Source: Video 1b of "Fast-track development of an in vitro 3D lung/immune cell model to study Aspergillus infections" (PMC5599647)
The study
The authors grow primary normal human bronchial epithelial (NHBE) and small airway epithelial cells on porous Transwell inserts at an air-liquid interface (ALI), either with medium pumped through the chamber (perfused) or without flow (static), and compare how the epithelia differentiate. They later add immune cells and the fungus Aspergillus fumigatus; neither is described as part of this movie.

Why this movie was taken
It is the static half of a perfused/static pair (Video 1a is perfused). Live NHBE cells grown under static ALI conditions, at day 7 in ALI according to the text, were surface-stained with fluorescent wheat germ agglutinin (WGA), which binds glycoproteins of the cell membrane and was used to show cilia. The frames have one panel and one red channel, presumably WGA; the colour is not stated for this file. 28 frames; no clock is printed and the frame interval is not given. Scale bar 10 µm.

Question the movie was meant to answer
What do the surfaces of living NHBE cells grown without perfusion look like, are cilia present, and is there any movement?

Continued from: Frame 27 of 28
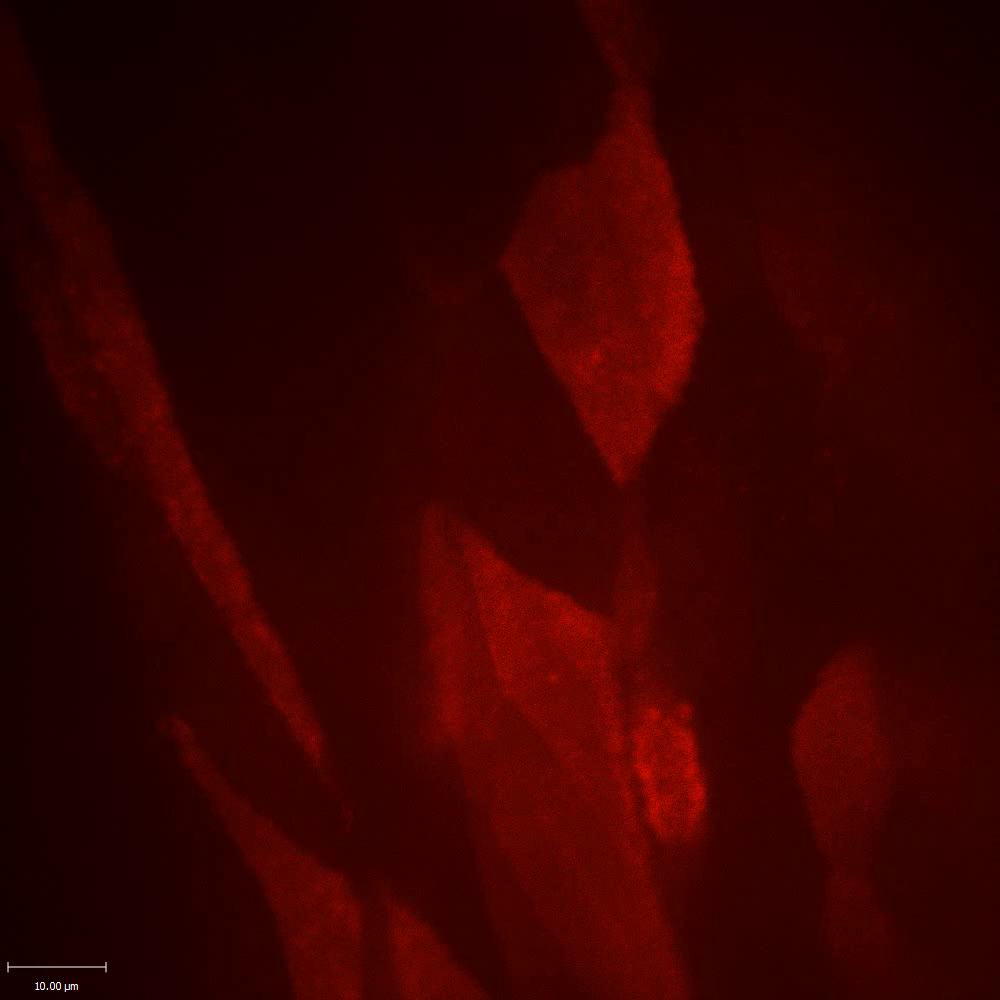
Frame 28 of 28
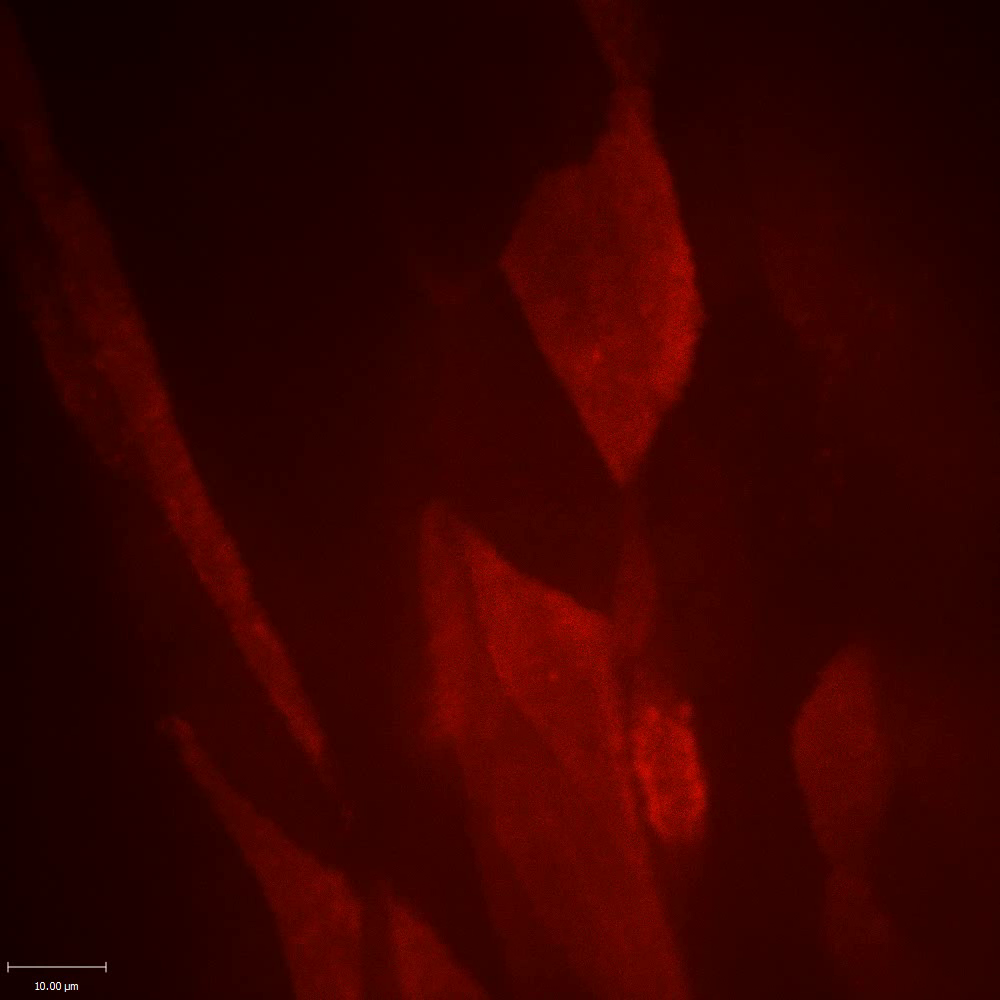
The epithelial surface ends the movie much as it began: mostly still, with two small patches in motion. Between the last two frames the dot on the faint narrow surface goes out, as it has after each earlier appearance, and the texture of this surface and of the pale strip still changes more than that of the flat cells. The flat cells hold their margins, the WGA-marked speck on the large one stays in place, and the small bright cell keeps its knobs.

The bright cell's discrete, fixed knobs argue that these particular structures are not moving. Slow exposure could blend many strokes into a steady picture, but beating cilia would then probably look smeared, so only a faint moving fringe could be missed there.

This static culture therefore shows flat, mostly unciliated-looking cells with isolated spots of rhythmic surface movement, probably sparse cilia, and no visible mucus transport. That probably reflects limited or early differentiation. One field cannot show how common such spots are or that lack of flow is responsible.

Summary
Airway basal cells exposed to air normally differentiate into mucin-secreting and multiciliated cells, whose beating cilia carry mucus along. WGA binds sugars of the cell surface coat, so it can show cilia, microvilli, membrane and adherent mucus, but does not distinguish them by itself. No frame interval is given, so times are frame numbers.

From frame 1 to 28, most of this static culture stays at rest. Spindle-shaped and angular cells, tens of micrometres long and roughly aligned, keep their margins, and the dark areas between them stay open. Their coat is faint and fairly even, and the speck on the large flat cell is never carried away. One small cell has a brighter, grainy coat with fixed upper knobs and shows no beat. Two small surfaces do move throughout: a faint narrow one beside the bright cell, where a dot lights up about every third frame, and a pale strip beside the large flat cell's tip, which brightens in alternate frames. Beating by a few cilia is the most likely cause. The flat cells are probably poorly differentiated, though WGA cannot identify them.

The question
The movie answers partly. In this field, living NHBE cells grown without perfusion have mostly smooth, flat surfaces, without a tight cobblestone layer (frames 1–28). Movement is present but confined to two patches a few micrometres across (compare frames 3, 4 and 6 for the dot; 7, 8 and 9 for the strip). The different rhythms in the two patches, beside steady neighbours, argue against focus or lamp flicker and favour sparse beating cilia, although no shafts are resolved. The knobs on the bright cell are about 1.2–1.7 µm across, too thick for single cilia, and do not move; clumped immotile cilia remain possible there. I see no directed transport and no cell displacement. The rhythm cannot be turned into a beat frequency, because frames may skip strokes. In the perfused partner movie, several broad, hair-like tufts change shape between frames, so the static field shows far less ciliary activity. One field of each cannot show that lack of flow is the cause.

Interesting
1. Two tiny surfaces move rhythmically, while the cell that looks most like a tuft does not. The moving ones could carry the first few motile cilia; rippling membrane or trapped mucus is less likely. Confidence is high in the movement, moderate in cilia. Test: record these patches at 100 frames per second or more, then stain the same cells for acetylated tubulin.

2. The small bright cell has a knobbly coat. It could be an early secretory or ciliated cell with microvilli, mucus or immotile cilia, or a cell rounding up in poor health. Confidence is high in the difference, low in its cause. Test: image in depth, then stain for FOXJ1, acetylated tubulin and MUC5AC, with a viability dye.

3. The labelled cells are elongated, roughly aligned and tapered, with dark areas between them and sharp lines where they may overlap. They may be spreading basal cells, cells in partial epithelial–mesenchymal transition, squamous cells or fibroblast contaminants, and the layer may be incomplete. Confidence is high in the shape, low in identity and gaps. Test: stain for p63, KRT5, E-cadherin, vimentin, involucrin and ZO-1, with z-stacks and electrical resistance.

